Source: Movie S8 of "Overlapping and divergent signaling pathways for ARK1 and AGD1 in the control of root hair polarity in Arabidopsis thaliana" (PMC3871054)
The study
The authors compare Arabidopsis plants mutated in ARK1, a kinesin with armadillo repeats, or AGD1, an ARF-GAP thought to act in membrane trafficking. They use double mutants and live imaging of root hairs, the tubular outgrowths of root epidermal cells that elongate at their tip.

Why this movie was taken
It is one of three movies of the vacuolar membrane (tonoplast), with companion movies of a wild-type and an ark1 root hair. This one shows a living root hair of the agd1 mutant (allele agd1-1) expressing GFP-TIP, a tonoplast intrinsic protein fused to GFP; the grey signal marks the vacuolar membrane. Single panel, spinning-disc confocal, 63x water-immersion objective. Optical sections were taken every 1 s for about 2 min; the clock in the frames runs from 0 to 1 min 59 s. There is no scale bar in the movie, and the tip of the hair is not labelled.

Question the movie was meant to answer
How is the vacuolar membrane arranged in an agd1 root hair, including near its growing tip, and how does it change over two minutes?

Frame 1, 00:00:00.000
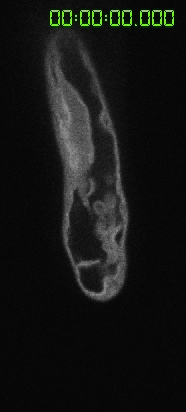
A root hair is a single epidermal cell that elongates by adding membrane and wall at its dome. Turgor, maintained with the help of the large vacuole, drives expansion, while actin-based transport delivers secretory vesicles. In growing wild-type hairs, known from other work, the apex is usually packed with vesicle-rich cytoplasm and the main vacuole stays behind it. AGD1 probably promotes GTP hydrolysis on ARF proteins, which control membrane traffic, so the movie asks whether vacuole organisation near the tip holds up without it.

GFP-TIP marks the tonoplast, so the dark spaces bounded by signal are most likely vacuole lumen. In this agd1 hair, vacuolar compartments reach almost to the rounded end, presumably the tip: one lies within the dome, leaving only a thin rim on one flank and a thicker mass of signal on the other. A membrane-bearing strand or sheet partly crosses between this lumen and a larger one behind it. Small rings and folded membrane crowd the opposite flank, suggesting small vacuoles or invaginations. Farther back, a broad, fairly even patch could be tonoplast seen face-on or membrane-rich cytoplasm, perhaps around the nucleus. One section cannot show whether these lumens connect, nor one frame whether the hair is growing.

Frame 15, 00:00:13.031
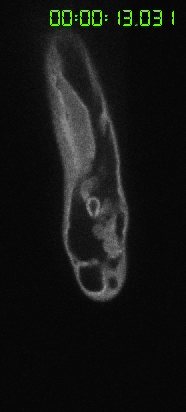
The tonoplast remodels within seconds while the overall plan of the vacuole holds, probably because actin- and myosin-driven cytoplasmic streaming pulls on and folds a pliable membrane. In the subapical lumen, a blurred ring resolves by about 6 s into a bright, teardrop-shaped loop, narrowed and at times seemingly open toward the tip. This resembles the tonoplast "bulbs" described in other plant cells, where folded double membrane carries extra TIP signal. Movement into the optical section could also explain the sharpening, so I can't say it formed now.

In the dome, a small dark lumen becomes distinct within the thick membrane-rich flank, and a band of signal now separates it from the larger apical lumen. Vacuolar compartments therefore still occupy the apex, although links outside this plane remain possible. The strand behind them persists, as does the broad patch farther back, so both are more stable than the folded flank. The tip does not measurably advance, but 13 s is too short to rule out slow growth.

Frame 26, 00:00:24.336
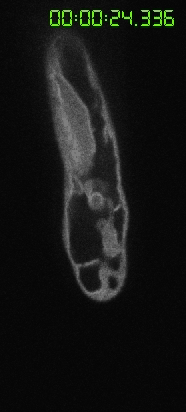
The tonoplast keeps reshaping around a stable vacuolar layout, but its folds differ in how long they last. The bulb-like loop, still teardrop-shaped at 17 s, becomes smaller and rounder by 20 s, blurs into a nearly filled disc at 22 s, then shows a ring again around a greyer interior. A bulb drifting so that the section grazes its cap would produce this sequence, so I favour movement in depth over collapse; real shrinkage is possible. It stays next to the membrane lobe behind it, as though tethered.

On the opposite flank, a thin strand or sheet appears from about 19 s and by 22 s bridges the peripheral tonoplast and the folded mass, outlining a small side lumen. It could be a cytoplasmic strand, probably moved by actomyosin, entering this plane. The small lobe beside that mass loses its separate outline. Nearer the tip, the cross-strand extends farther inward, yet the apical lumens persist and the tip still does not measurably advance.

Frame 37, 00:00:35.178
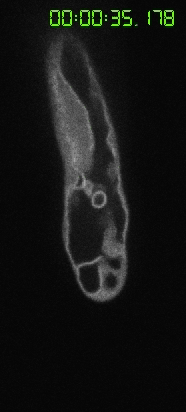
The bulb outlasts its faint phase: its membrane sharpens from 26 s, and by 35 s it is a crisp, slightly oval ring around a dark interior. This recovery supports drift through the optical section rather than collapse. Its interior is now as dark as the surrounding lumen, as expected if it holds vacuolar sap or if the section cuts its middle. The diffuse lobe behind it thins to a short chain of membrane leading to a small loop that opens against the flank from about 28 s, suggesting a tether to peripheral tonoplast.

The side strand is short-lived: it swings crosswise at 26 s and is gone by 28 s, either retracted or out of plane. Near the tip, the cross-strand becomes a continuous boundary joining the folded mass, so the apical lumen looks closed off in this section. The folded mass narrows, while the small lumen in the dome widens. Actomyosin probably drives this remodelling. The tip has edged outward by only about 1% of the hair's width since the start, too little to call growth.

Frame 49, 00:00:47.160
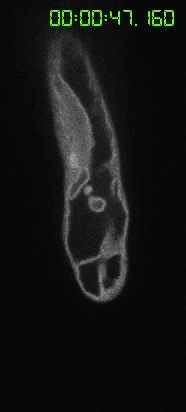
The apical vacuole becomes simpler while the tonoplast behind it keeps folding. In the dome's thick flank, the bridge of membrane between two small lumens breaks into a stub from about 41 s, and by 47 s a single elongated lumen remains. This could be homotypic vacuole fusion, but two lobes of one vacuole would look the same if the bridge left the section. The partition from the neighbouring apical lumen persists, so vacuole still fills much of the dome. The tip has crept outward by about 1.5% of the hair's width in all; slow growth or a small change of focus could explain that.

Farther back, a diffuse patch on the flank resolves by 43 s into a narrow loop, which lengthens and appears to join the earlier small loop. A smaller loop also opens on the opposite flank; both may be sheets or cytoplasmic strands pulled by actomyosin. The bulb shifts slightly tipward, and its chain thins to a bead with dark gaps on either side in this plane. The bulb's pointed side facing the bead by 45–47 s still suggests a tether, though greying of its interior fits renewed drift in depth.

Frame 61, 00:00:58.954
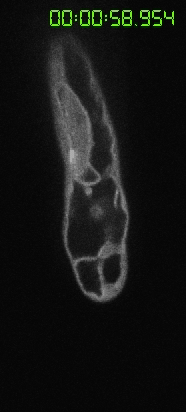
The bulb leaves the focal plane while the tonoplast around it keeps folding. Its ring greys at 49 s, breaks into an irregular patch by 51 s and is mostly a diffuse glow from 53 s. That glow persists near the same site, so drift in depth explains this better than rupture or fusion with the surrounding membrane, though collapse is not excluded. The bead no longer follows the bulb but stays against the flank loop, which weakens my idea that it tethers the two.

That loop swings from a narrow, oblique fold into a broader pocket projecting across the lumen by 55–59 s. Opposite it, the small side loop blurs, reopens and ends as a bright, thin strand, perhaps closely apposed membranes seen edge-on. Actomyosin is a likely driver of both. Beside the tipward end of the broad patch, a spot brightens to about 1.5 times the patch by 57 s, perhaps layered tonoplast entering the section.

In the dome, the stub is gone and the lumen is a smooth oval, so the simpler form has lasted. The partition persists, membrane-rich material remains at the extreme apex, and the tip shows no measurable advance.

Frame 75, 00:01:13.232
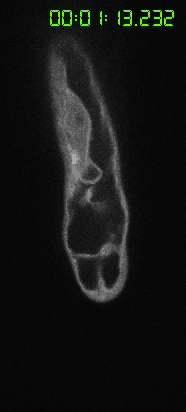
The agd1 hair's apical cytoplasm redistributes while vacuole still fills much of the dome. Material earlier heaped on one flank of the apex forms a more even, thicker cap, and the folded mass condenses into a bright knob on the cross-strand by about 73 s. The partition between the apical lumens blurs around 66–68 s, then becomes a wedge broad at the apex and faint toward the cross-strand. The lumens could be connecting there, but a tilted partition leaving the section would look the same. The tip shows no measurable advance.

A faint oval ring returns at the bulb's site at 60–62 s before fading again, which favours a bulb moving in depth over one that collapsed. The side strand curves into a hook by 64 s, shortens to a stub by 66 s and merges with the flank by about 71 s. The bead swells, and by 73 s is a bright rod touching the bulb's glow, partly reviving the tether idea.

A small, round dark spot is now clear inside the broad patch, which is therefore probably the nucleus with its nucleolus. Nuclear signal would imply some soluble GFP, so diffuse signal elsewhere may be cytoplasm as well as membrane.

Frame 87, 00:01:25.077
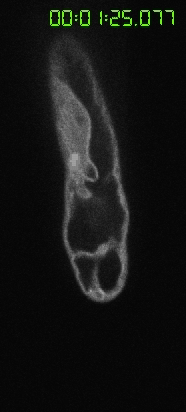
The apical cytoplasm thins again as vacuole pushes further into the dome of this agd1 hair. The thick cap shrinks, and the larger apical lumen broadens and reaches closer to the tip while its neighbour narrows. Their partition thins, and its rear part fades almost to the darkness of the lumens by about 80 s; at 85 s only a faint trace reaches the cross-strand. The two lumens may therefore connect behind a partial partition, although a sheet tilting out of the section would look the same. A tiny ring appears at the extreme apex beside the partition, perhaps a small vacuole or tonoplast fold entering the section. The tip still shows no measurable advance.

Farther back, the bright rod opens into a small ring by about 79 s, then becomes a finger-like lobe attached to the flank. The bulb's remnant fades to a central haze, so the rod no longer supports a tether between them. The flank loop also narrows into a teardrop, and the broad patch loses its thin rearward extension. The dark spot within that patch stays in place and at full contrast, as a nucleolus would. Actomyosin-driven streaming probably redistributes the cytoplasm and membrane, although movement in depth could contribute.

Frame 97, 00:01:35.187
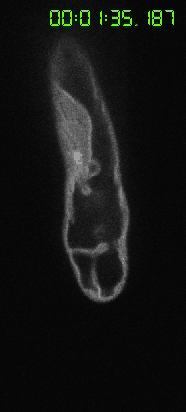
The agd1 hair's vacuolar compartments now look less separate near the tip. The cross-strand, continuous at 85 s, ends in a membrane-rich knob by 87 s and stays detached from one flank through 95 s, leaving the larger apical lumen open to the subapical lumen in this plane. The boundary may therefore be a cytoplasmic strand or incomplete sheet rather than a sealed wall, making my "closed off" impression doubtful; an attachment drifting out of focus would look similar.

In the dome, the partition sharpens into a thin line reaching the apex, but its rear part fades almost to lumen darkness by about 92 s, leaving a gap before the cross-strand. The two apical lumens could be open to each other there as well. The tiny apical ring is lost, and membrane-rich material now lies in small patches on either side. Vacuole still fills the dome, with no measurable tip advance.

Farther back, the teardrop becomes angular, then rounds into a small ring, while the finger-like lobe narrows to a stalked knob. The nucleolus-like spot fades by about 93 s, probably leaving the section. A diffuse spot emerges behind the cross-strand from about 92 s, perhaps another bulb or fold approaching focus. Actomyosin probably drives these movements.

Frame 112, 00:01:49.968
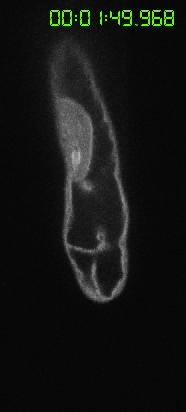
The free end of the cross-strand in this agd1 hair now carries a membrane loop. The diffuse spot behind it resolves into a small ring by 97 s, meets the knob by about 103 s, and by 107–110 s forms a curl continuous with the strand, which bows tipward. The ring is probably a fold or bulb of the same tonoplast sheet coming into focus, rather than a separate vacuole fusing with it. The gap to the opposite flank lasts throughout, strengthening the reading of an incomplete sheet or strand over a sealed wall.

Farther back, the small ring shrinks into the edge of the broad patch and is gone by 103 s, while the patch smooths into a half-oval. The nucleolus-like spot is no longer visible, so the section may now pass through another part of the nucleus. The bright spot at the patch's tipward end gains a darker centre, as a bulb would. The stalked knob blurs into a short stub.

In the dome, membrane-rich material thickens again on one flank, narrowing the smaller lumen. The partition reaches the cross-strand at about 101 s, but its rear end is free again by about 107 s, so the link between these sheets comes and goes in this plane. The tip shows no measurable advance.

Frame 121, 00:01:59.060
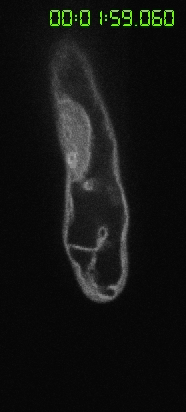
The tonoplast sheets near the tip of this agd1 hair reconnect as apical cytoplasm shifts. By about 113 s the apical partition again meets the cross-strand, in a three-way junction, and the strand loses its bow and kinks there, as if the partition were pulling on it. The strand's loop sharpens into a stalked ring, and the notch on the facing flank smooths out, perhaps the relaxing site of its former attachment.

Membrane-rich material buries the partition's apical end, reducing the smaller lumen to a triangle. At the apex, a flap curls around a tiny lumen, probably a fold or small vacuole. Farther back, the stub becomes a small ring, and the bright ring beside the probable nucleus persists.

Vacuole has occupied this dome for two minutes while the tip edge moved only about 2% of the hair's width, mostly in the first minute; a slight focus change could account for that. In growing hairs treated with latrunculin B, vacuoles move toward the tip within minutes as the apex reorganises [PMC3792037]. Apical vacuole could thus reflect slowed or arrested growth, or altered actin, rather than a direct effect of losing AGD1.

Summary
A root hair combines turgor from its vacuole with delivery of wall and membrane to its tip, and streaming cytoplasm repeatedly deforms the tonoplast. In this agd1 hair, the vacuole keeps a broadly stable layout while its membrane remodels within seconds. At 0 s, vacuolar lumen already lies in the dome beside a thick, folded mass of membrane on one flank. A bulb-like ring sharpens by 35 s, fades to a glow by 59 s and briefly returns as a faint ring at 60–62 s, most likely drifting through the section. Meanwhile the flank simplifies: small lumens become one by 47 s, and the folded mass condenses into a knob on the cross-strand by 73 s. The cross-strand looks continuous at 35 and 59 s, has a free end at 95 s and carries a stalked ring at 119 s. Apical cytoplasm thickens around 73 s, thins, then heaps on one flank by 119 s. The broad patch farther back is probably the nucleus, since it shows a nucleolus-like dark spot from about 50 to 92 s. Actomyosin probably drives the membrane movements. The tip edge moves by only about 2% of the hair's width.

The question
The movie answers this partly. The tonoplast lines the hair as a thin peripheral rim and encloses large lumens that reach into the dome, subdivided by a cross-strand and a lengthwise partition (35 and 59 s); both have gaps in this plane around 92 s. Only a thin, shifting cap of cytoplasm or membrane remains at the apex. Vacuole occupies the dome throughout (0 to 119 s). The companion wild-type hair keeps its apex filled with cytoplasm, with the large vacuole behind it, and advances by about 11% of its width in the same time; the ark1 hair's vacuole also comes close to its tip, behind a thicker cap. One optical plane cannot show which lumens connect, or separate remodelling from drift in depth. Nor can one hair, barely growing if at all, show whether loss of AGD1 causes this layout; that needs growth-matched wild-type hairs.

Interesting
The cross-strand's attachment to the flank creeps away from the tip, by roughly a third of the hair's width between 35 and 119 s, while the tip barely moves. The anchor may slide along cortical actin. I am fairly sure of the shift within this plane, but a tilted sheet drifting in depth could mimic it. Fast z-stacks with an actin marker, with and without latrunculin B, would test this.

The folded mass is largely lost from the flank. Small vacuoles may be merging into the main one, or the folds may be flattening, gathering into the knob or leaving the plane. My confidence in fusion is low. Photobleaching one compartment's tonoplast, or photoactivating a lumenal dye, would test connectivity in 3D.

A spot beside the tipward end of the probable nucleus brightens from about 35 s to roughly 1.5 times its surroundings by 57 s, then stays in place and shows a dark centre from about 101 s. It could be a persistent bulb with layered membrane. Signal inside the nucleus would be odd for a tonoplast protein and suggests some soluble GFP. Volumetric tracking with a second tonoplast marker and a nuclear marker would test both.

